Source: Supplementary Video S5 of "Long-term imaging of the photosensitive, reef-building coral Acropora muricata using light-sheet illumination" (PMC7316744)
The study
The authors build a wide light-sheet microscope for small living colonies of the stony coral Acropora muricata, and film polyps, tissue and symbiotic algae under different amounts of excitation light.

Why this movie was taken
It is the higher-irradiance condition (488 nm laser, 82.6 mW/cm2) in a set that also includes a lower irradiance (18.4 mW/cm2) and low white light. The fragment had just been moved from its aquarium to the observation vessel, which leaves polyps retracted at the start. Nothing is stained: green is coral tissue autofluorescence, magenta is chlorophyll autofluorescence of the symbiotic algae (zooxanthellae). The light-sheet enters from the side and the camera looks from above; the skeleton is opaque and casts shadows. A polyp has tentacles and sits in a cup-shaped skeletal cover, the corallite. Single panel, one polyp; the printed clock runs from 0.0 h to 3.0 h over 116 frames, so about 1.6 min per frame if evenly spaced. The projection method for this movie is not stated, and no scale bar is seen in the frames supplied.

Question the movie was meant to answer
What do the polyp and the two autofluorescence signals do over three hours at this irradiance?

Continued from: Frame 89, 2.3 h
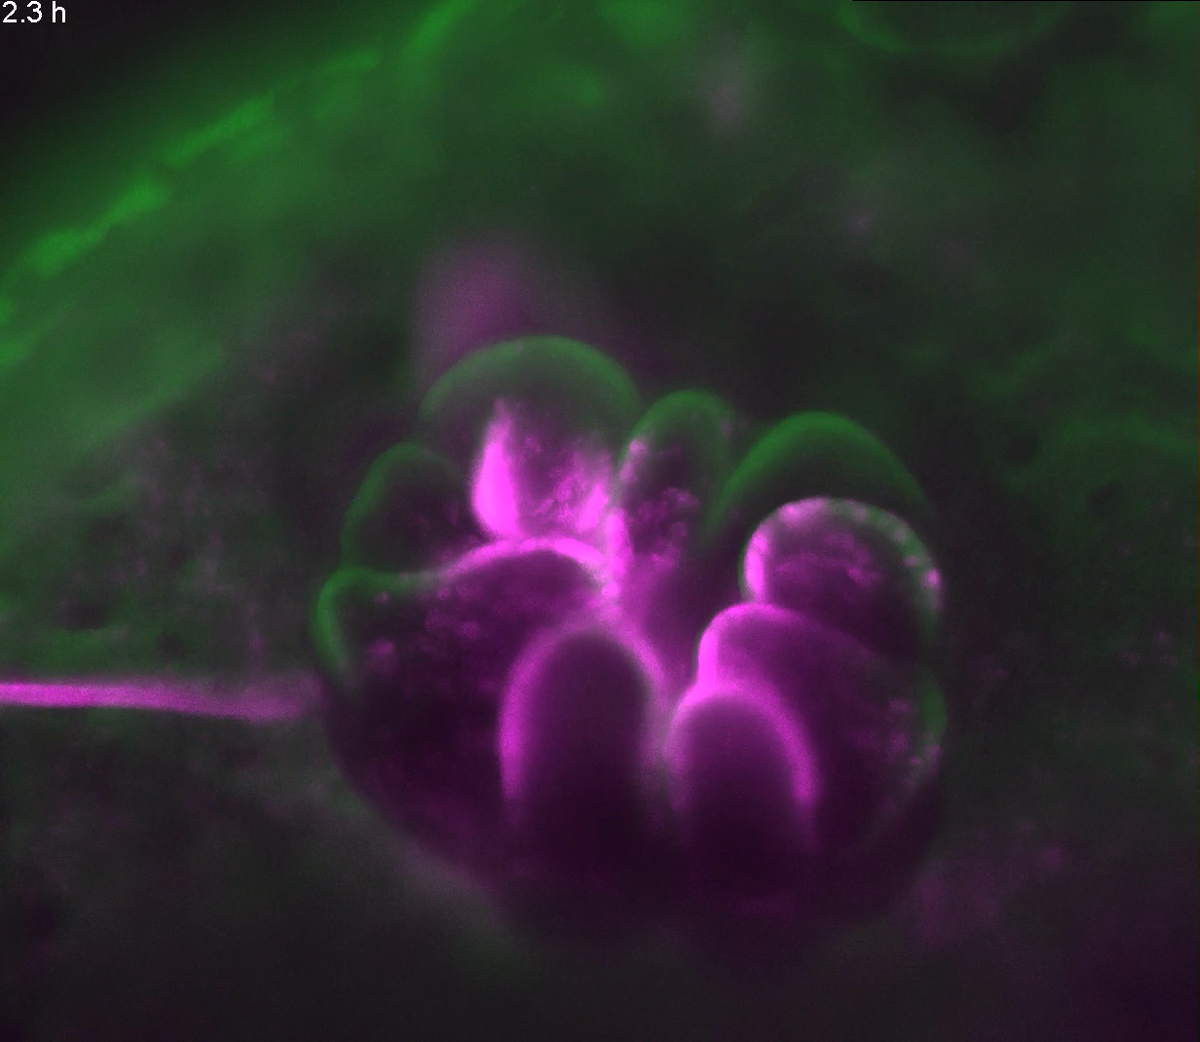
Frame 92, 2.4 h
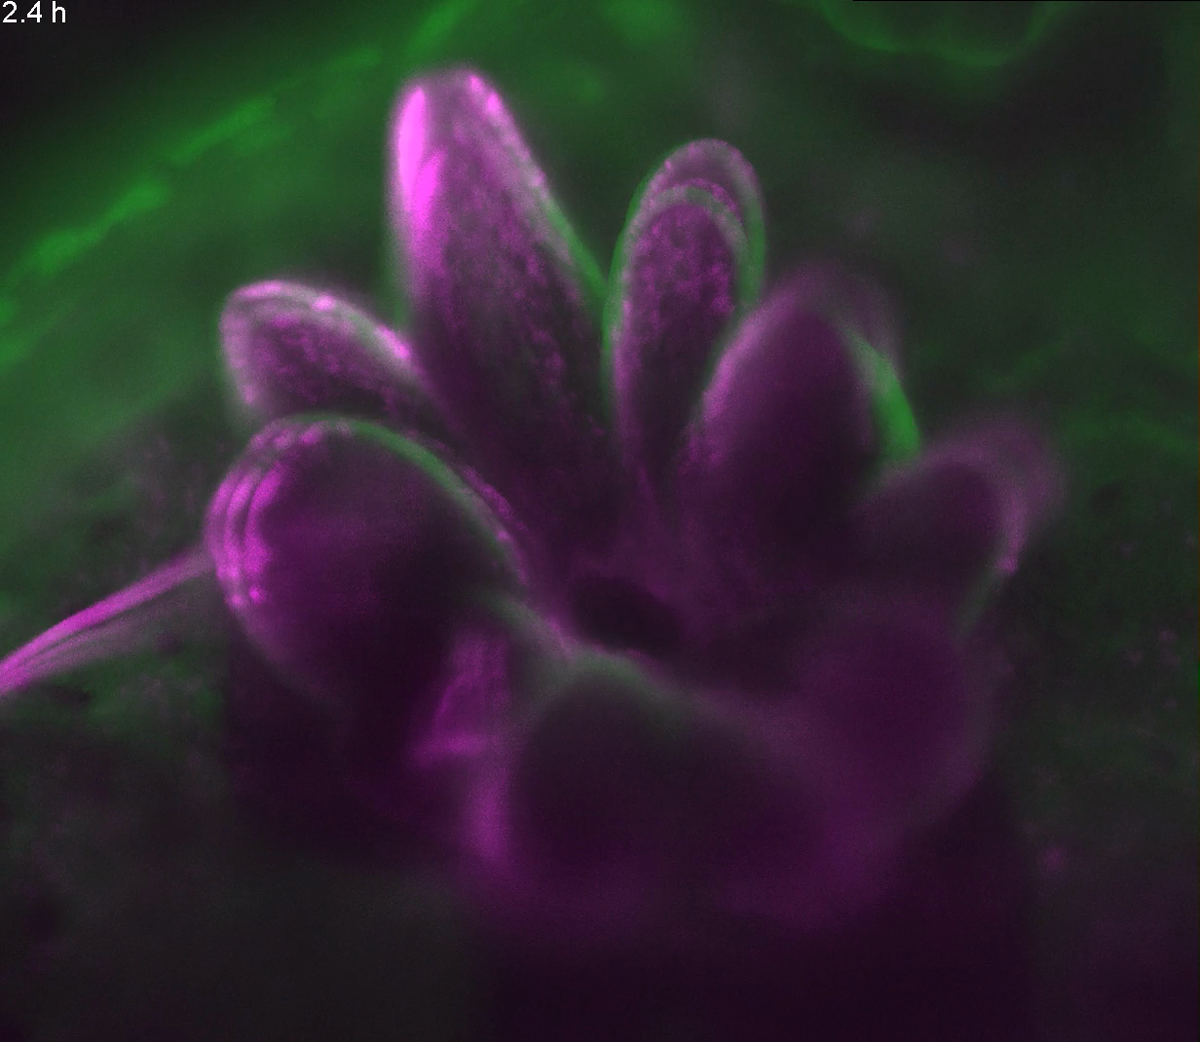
The polyp reverses this closure almost at once. Within about one frame interval, the rear tentacle and its neighbours lengthen and fan out, followed by the left tentacle and, more slowly, the curled one two places right of the rear. As in the 1.2 h recovery, muscle relaxation and refilling with retained or redistributed gut fluid would fit. Dense algal clusters in the rear tentacle spread into spots and short streaks along its length, as expected if the wall stretches beneath them. A dark oval appears between the tentacle bases, perhaps the mouth or shaded oral disc.

The polyp reopens with the strand still present, so its presence alone does not keep the crown shut; a brief touch response remains possible. The left tentacle sweeps outward, then rounds up as the strand swings to its tip. They now appear to meet, but overlap in depth could mimic contact. Repeated outlines of both suggest movement during acquisition. Algae-bearing tissue beside the front tentacle stays crumpled, probably a tentacle not yet refilled.

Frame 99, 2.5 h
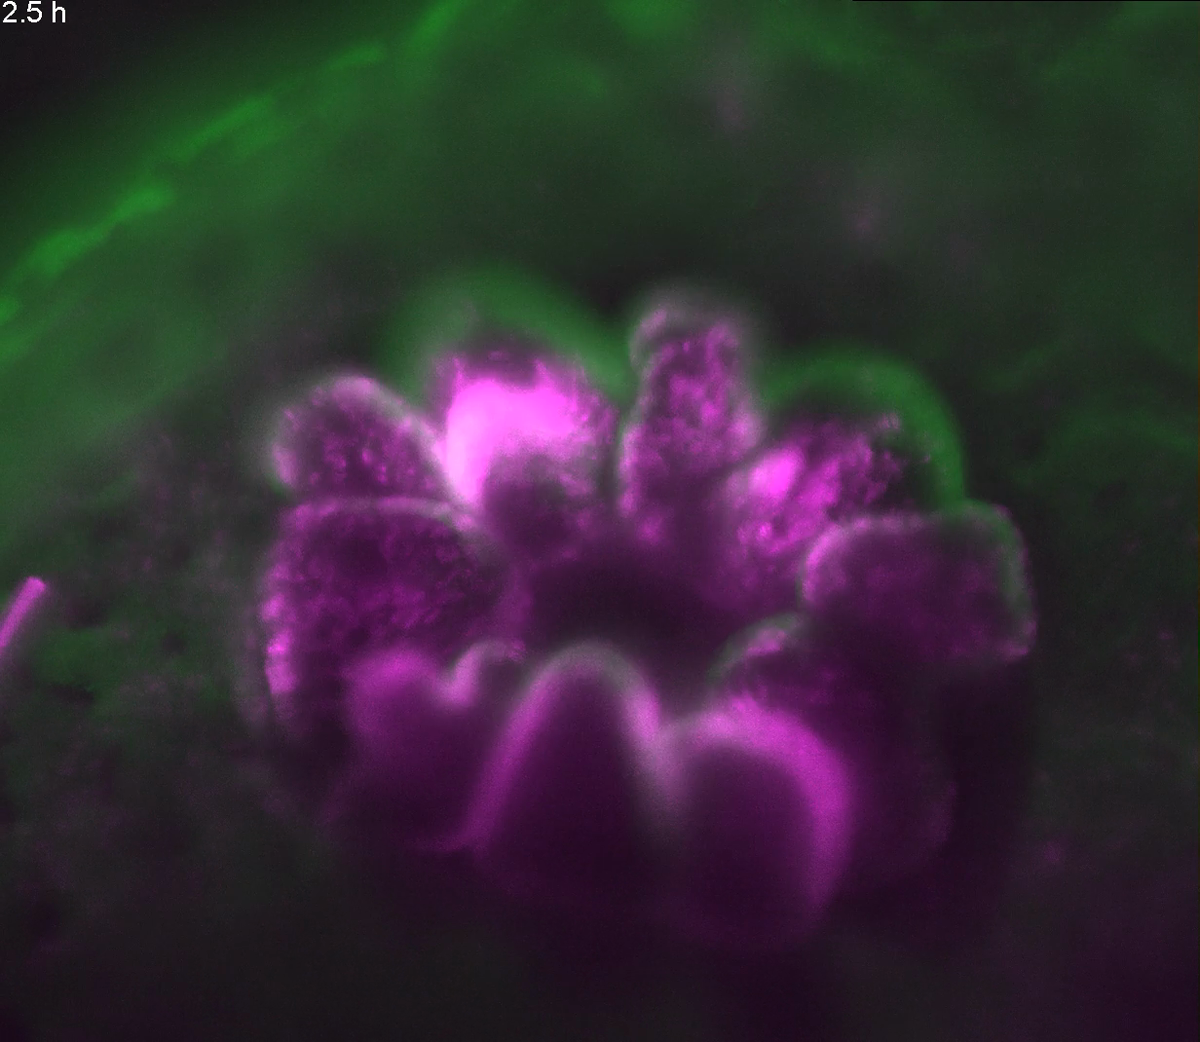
The polyp opens almost fully, then contracts again, this time without visible contact from the strand. The strand stays against the left tentacle for a few minutes, then pulls back, leaving a blunt tip well clear; the left tentacle lengthens outward as the gap opens. The rear tentacle next shortens alone into a squat dome, its algae crowding into swirls beneath an arc of host fluorescence, and begins to re-extend. Then the whole crown shortens within about one or two frame intervals.

A local contraction thus precedes the general one, perhaps because excitation spread through the nerve net, although two separate events are possible. The strand's absence weakens touch as the explanation, but a delayed response or unseen stimulus remains possible.

The tentacles become blunt and wrinkled around a still-open dark centre, suggesting lengthwise muscle shortening and fluid loss more than full infolding. Their algal mottling returns as the walls compact. The front tentacles brighten as those behind shorten, supporting relief from shading rather than chlorophyll change.

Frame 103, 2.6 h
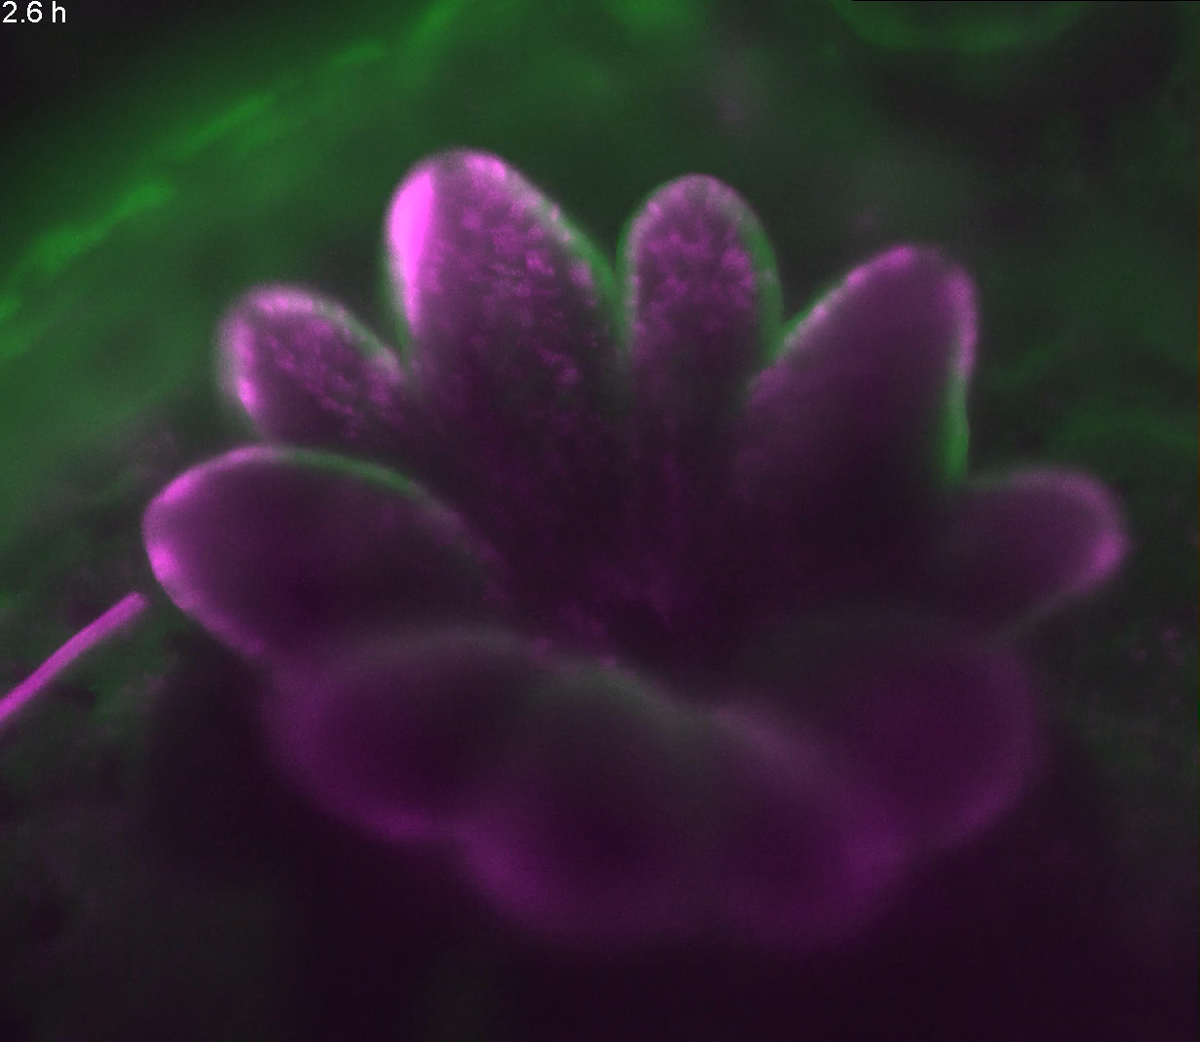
The polyp reverses this contraction too, reopening its crown within about six minutes. Refilling is staggered: the front tentacles and the one two places right of the rear round into domes first, while the rear tentacle stays short; then the rear, left and right tentacles lengthen outward before the spread slows. Shared gut pressure probably drives this, with each tentacle's muscles relaxing at their own time.

As the walls stretch, beaded and crowded algae separate into spots or smooth rims, and the host-fluorescent arcs narrow to thin outer borders, supporting uncurling. The rear tentacle's intense chlorophyll patch shrinks but persists on one flank with a sharp edge, so packing alone is unlikely; direct illumination beside a shadow may contribute. The broad dark centre closes to a small spot between the swollen bases, so that cavity was not simply the mouth.

The strand swings back, ending just short of the left tentacle, yet the crown keeps opening, so its approach alone does not trigger closure.

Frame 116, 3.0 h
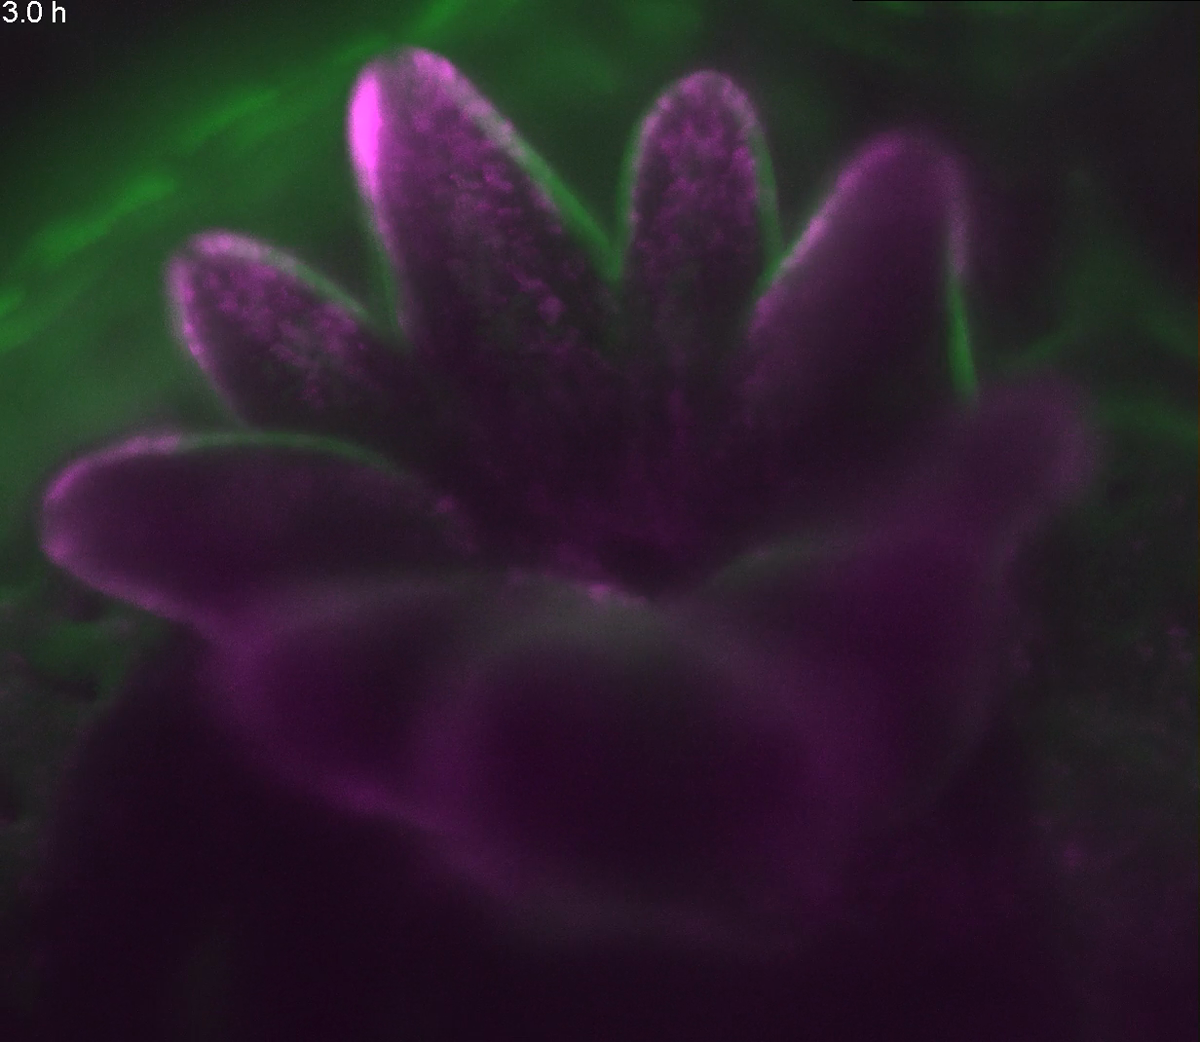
The polyp ends the three hours at about its widest spread, having held its crown open through most of this interval. The rear, rear-left and left tentacles lengthen over the first several minutes, with algal spots spreading along their walls, consistent with continued filling. Near 2.8 h the front of the crown collapses: at least one tentacle shrinks within one frame interval to a crumpled fold with bright chlorophyll, then refills by the next as a broad dome, while the rear tentacles stay extended. Near 2.9 h several tentacles shorten and those on the right swing inward, but they re-extend within minutes. A contraction need not become full closure.

The strand is at the edge of view, well clear of the crown, during the front collapse and gone by the later dip, further weakening touch as a general trigger. The rear-left tentacle's algal spots blur and then return, which fits movement or a focus shift, not bleaching.

This irradiance therefore permits recovery and extension, but the two signals diverge. Host fluorescence in the surrounding tissue has fallen to about a third of its early level or less, even where the crown casts no shadow. Chlorophyll in the rear tentacle is only slightly dimmer than at 2.0 h. Bleaching of host pigment is plausible, but movement and focus change prevent a clean measurement, and only the lower-light movies could show whether blue light drives the contractions.

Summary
An *Acropora* polyp is a water-filled animal: muscles shorten and curl its tentacles, while relaxation and gut fluid re-extend them. Algae ride in the tentacle walls. At 0.0 h the polyp is withdrawn, with only two short lobes in its cup. These pulse and refill; a third joins by 0.6 h and five surround a dark centre by 0.7 h. At least eight tentacles form a fan by 1.2 h. The crown then alternates opening with contraction: a coordinated collapse near 1.2 h, a slower closure by 1.5 h, a sharp one at 2.3 h, and another near 2.5 h, each reversed, the sharp ones within minutes. Single tentacles, and at 2.8 h the front of the crown, also contract alone, so local muscle action adds to shared pressure. By 3.0 h the crown is about as wide as it gets. Shortening crowds the algae and bares host-fluorescent outer walls; extension spreads the algae into spots and narrows those walls to rims.

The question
The movie answers the behavioural part clearly for this polyp: at this irradiance it re-extends (0.6, 1.2 h), contracts reversibly (2.3 h) and ends expanded (3.0 h). The signals diverge. Host fluorescence in the tissue sheet falls to roughly half by 1.2 h and a third or less by 3.0 h, even beyond the crown's shadow. Outer-wall arcs fall too: in contracted crowns the rear arc at 2.3 h is little over half as bright as at 1.2 h, while chlorophyll there, and in the extended rear tentacle from 2.0 to 3.0 h, changes little. Loss of host signal, plausibly photobleaching, therefore fits better than weaker light alone. Chlorophyll in the sheet does fade alongside host signal, however, so focus change probably contributes there.

In the companion low-irradiance movie, another polyp also re-extends and also makes one brief coordinated shortening, near 0.6 h, so contraction does not require strong light. Its sheet loses between nothing and about a third of its host signal. In the movie where irradiance rises from 9.2 to 59.7 mW/cm2, a polyp ends with its tentacles shortened to domes. Single polyps with unknown display scaling cannot establish a dose effect.

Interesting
1. Host fluorescence lines outward-facing walls, where algal signal is sparse (0.6, 2.3 h). The two partners may be distributed unevenly, perhaps shielding tissue exposed during contraction. The separation is fairly certain, its function speculative. Sections with pigment and algal imaging, plus irradiance measured inside open and closed crowns, would test it.

2. One tentacle shortens alone just before two crown closures: the rear-left before 2.3 h, the rear before 2.5 h. A local contraction may spread through the nerve net, but solo shortenings at 2.0 and 2.8 h stay local, so coincidence or a spontaneous rhythm remains possible. The strand, probably a filamentous alga, reaches the crown before the 2.3 h closure only. Faster imaging, gentle touch of one tentacle, and varied light would help.

3. The dark gaps in the surrounding tissue, sharp at 0.0 h, blur by 0.6 h and largely disappear by 1.2 h. Over the movie the whole fragment also slides sideways by about 8% of the field, fastest early and alike on both sides of the corallite. That looks like the fragment settling, so a focus shift is the simpler cause, though the tissue sheet may also inflate over the skeleton. Depth-resolved stacks with the skeleton as a fixed reference would decide.

